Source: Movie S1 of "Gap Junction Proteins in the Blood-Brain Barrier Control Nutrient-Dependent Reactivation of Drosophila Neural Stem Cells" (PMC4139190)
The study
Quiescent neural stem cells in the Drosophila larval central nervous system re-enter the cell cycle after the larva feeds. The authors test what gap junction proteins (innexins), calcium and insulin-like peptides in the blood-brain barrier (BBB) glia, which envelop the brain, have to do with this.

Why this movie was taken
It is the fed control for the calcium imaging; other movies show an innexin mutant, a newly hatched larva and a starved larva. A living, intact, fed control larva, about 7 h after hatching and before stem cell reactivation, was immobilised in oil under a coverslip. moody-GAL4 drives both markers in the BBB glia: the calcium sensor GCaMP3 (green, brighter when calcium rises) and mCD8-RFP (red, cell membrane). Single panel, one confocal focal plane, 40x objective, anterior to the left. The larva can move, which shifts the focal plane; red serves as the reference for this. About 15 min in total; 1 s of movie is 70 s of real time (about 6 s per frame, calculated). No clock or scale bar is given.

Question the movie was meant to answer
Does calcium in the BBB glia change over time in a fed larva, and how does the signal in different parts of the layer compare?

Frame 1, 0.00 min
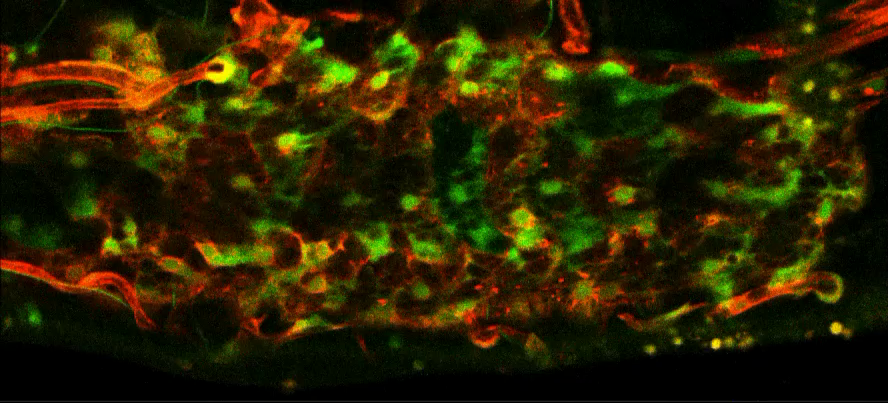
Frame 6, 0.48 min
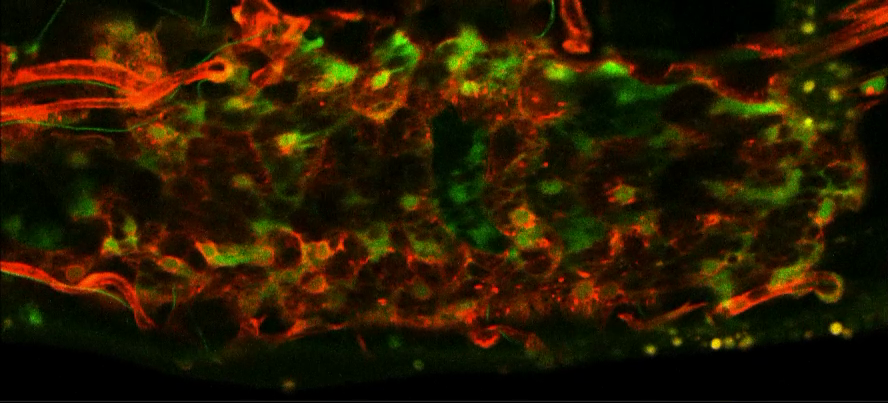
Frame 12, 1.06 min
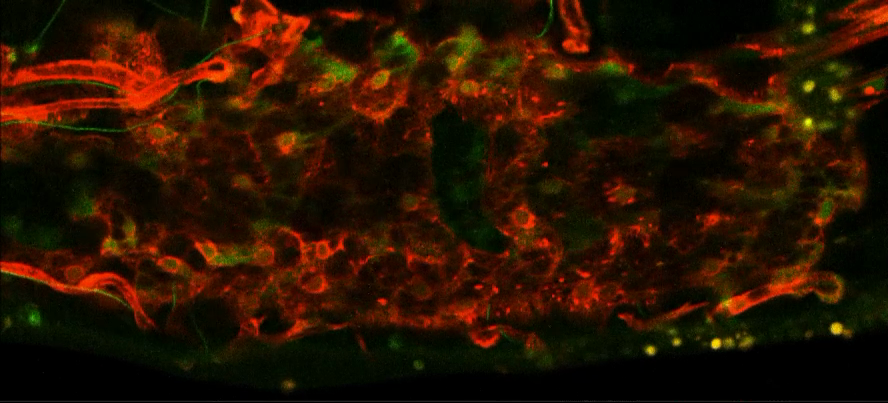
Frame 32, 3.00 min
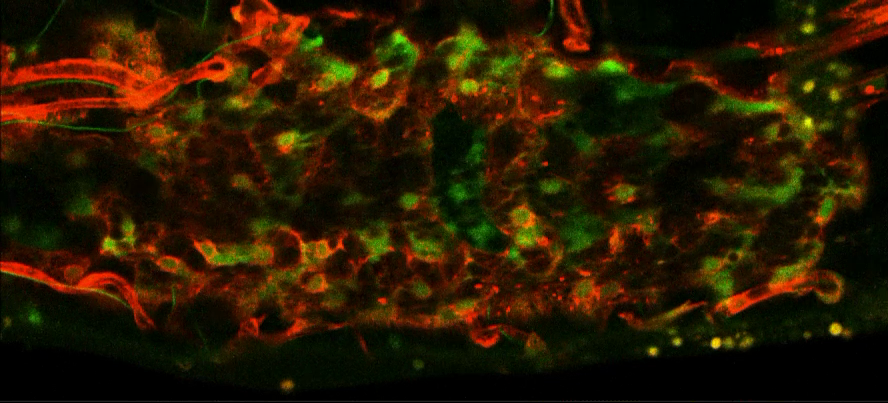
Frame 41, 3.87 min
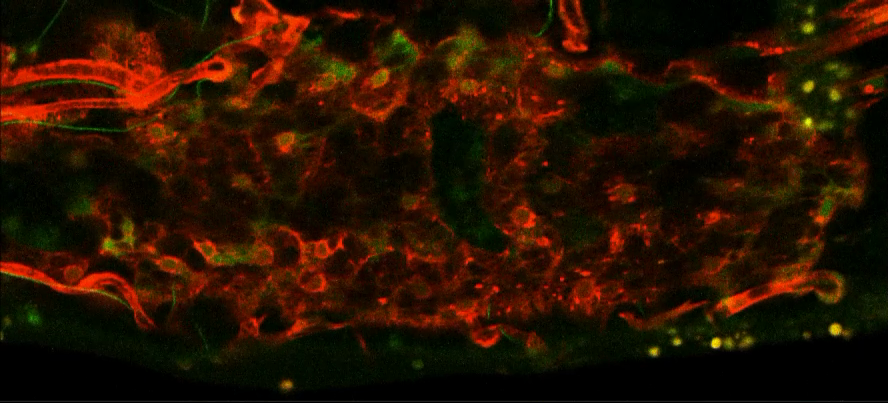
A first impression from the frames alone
Shared calcium pulses shrink, then give way to a slow tonic rise and plateau. GCaMP3 falls from a high level at 0.00 min, rises again by 3.00 min, and makes a third rise near 5.71 min with only about a quarter of the second one's gain. No shared pulse follows in the remaining nine minutes. Instead GCaMP3 climbs slowly and levels off about a quarter above the quiet level, while mCD8-RFP weakens. A mere stop would leave calcium at rest, so this looks like a change of mode. Inference: the glia may move from pulsed release to sustained entry, with lasting calcium inhibiting IP3 receptors. Alternatively, pumps may weaken under oil, or a response evoked by mounting may be damping out. A pH effect on GCaMP3 is also possible. If real, tonic calcium could drive a different pattern of insulin-like peptide release than pulses do.

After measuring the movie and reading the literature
Brain barrier calcium pulses fade, then creep upward
In one pressed, living fly larva, the cells wrapping the brain brighten together in weakening calcium pulses and then brighten slowly for about eight minutes; the original paper already plots this curve without discussing it, and its cause, possibly stress from mounting, is untested.

What cannot be tested comes first: no movie varies oxygen, light, pressure or delay, and there is no calcium-insensitive green control. The cause of the slow climb, and strictly that it is calcium, therefore remain untested.

What is seen is sound. In this one fed larva the glia around the brain brighten together, less the next time, and then brighten slowly. Whole-frame green peaks at 25.8 (3.1 min) and 19.1 (5.7 min), then climbs from 16.8 to 20.9 while red fades. Of 60 pulsing sites, 58 rise by more than 10%, with a median of 1.75 times quiet level. The third gain is 0.32 of the second. No shared fast event above 0.026 dF/F follows 7 min, though the same filter finds pulses of 1.14 and 0.36. The plateau is weak: 49 of 60 sites are still rising by more than 5% after about 12 min. The first pulse is seen only falling.

The climb lies where the pulses lay (map correlation 0.73, against 0.19 with red change). Three non-glial patches stay flat or fall; one far-left patch rises. Focus contributes something, since red change correlates with the rise (rho 0.44), but 16 of 17 sites with steady red and well-kept structure still rise.

A switch of signalling mode is not established. Calcium was back at rest before the small third pulse, and the apparent link between a weak third pulse and an early climb vanishes when position is controlled (0.41 to 0.04). The preparation is the likelier cause. The authors report pressure sensitivity and stopped at 15 min, and one of six unfed larvae gives nearly the same curve. The counts are mixed, however: only two of six fed brains climb strongly, three of six innexin mutants climb gently, and starved brains fall. Squeezing evokes InsP3R and Inx2 waves in wing discs, and energy loss raises calcium lastingly in mammalian glia; both are analogies.

The curve is in print. Fig 5B plots this recording, and Fig 5B'' shows the same at four of four sites; the text is silent on it, and the 20-site traces in Fig S5E' appear flat late on. What is left as new is that the climb starts earlier at the anterior end (rho 0.72, 58 sites; 0.85 in 31 steady-red sites). That rests on one larva, and tilt is not excluded. Observation confirmed, mechanism unknown, novelty low.

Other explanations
1. Physiological switch from store-release pulses to sustained entry (about 15%). For: same compartments, smooth rise, pulses lost. Against: no store sensor or perturbation; green was back at quiet level before pulse 3, which was already small, so lasting calcium did not precede the shrinking; the site-to-site link between a weak pulse 3 and an early rise (rho 0.41) vanishes once anterior-posterior position is held constant (0.04).
2. Slow focus drift (about 10% as sole cause; likely contributor). For: 5 px drift; late/quiet ratio correlates with red ratio (rho 0.44); local red structure worsens towards the posterior (rho -0.38). Against: steady-red sites rise as much (31-32 sites, median 1.90), better-kept sites rise no less (1.92 against 1.69).
3. pH effect on GCaMP3 (about 5%). Acidosis would normally dim it (established knowledge); alkalinisation not excluded.
4. Random silence after a burst, with unrelated baseline creep (about 15%). Most fed traces hold 1-3 pulses, so nine silent minutes are not unusual.
5. Bleaching or display: rejected as cause of the rise; fading red inflates the ratio (1.46 against 1.24 raw).

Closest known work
PMC4139190 (opened): the same data, Fig 5B; plotted, not interpreted. Left as new: only the anterior-first order of the climb, in one larva.
PMC4980486 (opened in passages): wing-disc InsP3R and Inx2 calcium waves seen in vivo only when larvae were squeezed under a coverslip. Differs: other tissue, waves, no tonic climb in the passages read.
PMC5317010 (opened in passages): cultured-disc oscillations for about 2 h, then activity declined; decline, not rise.
PMC8601605 (opened in passages): spikes to waves to 'fluttering' with stronger stimulation; other tissue and model.
PMC5675856 (opened in passages): oxygen and glucose deprivation causes sustained calcium increases in Bergmann glia; mouse slice, no preceding pulses described.
Searches 20, 26, 27, 38 returned no later study of calcium modes in BBB glia (titles and abstracts only).

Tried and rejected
Repeated or spliced frames and saturation: none. Dense optical-flow registration returned no output; replaced by rigid registration. Focus as sole cause: not supported. Bleaching: wrong direction for green. Hidden shared fast pulses after 7 min: none above 0.026 dF/F, with the same filter detecting pulses 2 and 3. Weak pulse 3 causing early climb: disappears when position is controlled. A rise over the whole field: three non-glial patches flat or falling, but one far-left patch rose slowly throughout (10.7, 12.5, 13.6, 14.5), which I cannot assign. Mutant movie as replicate: rejected, red collapses and the plane changes.

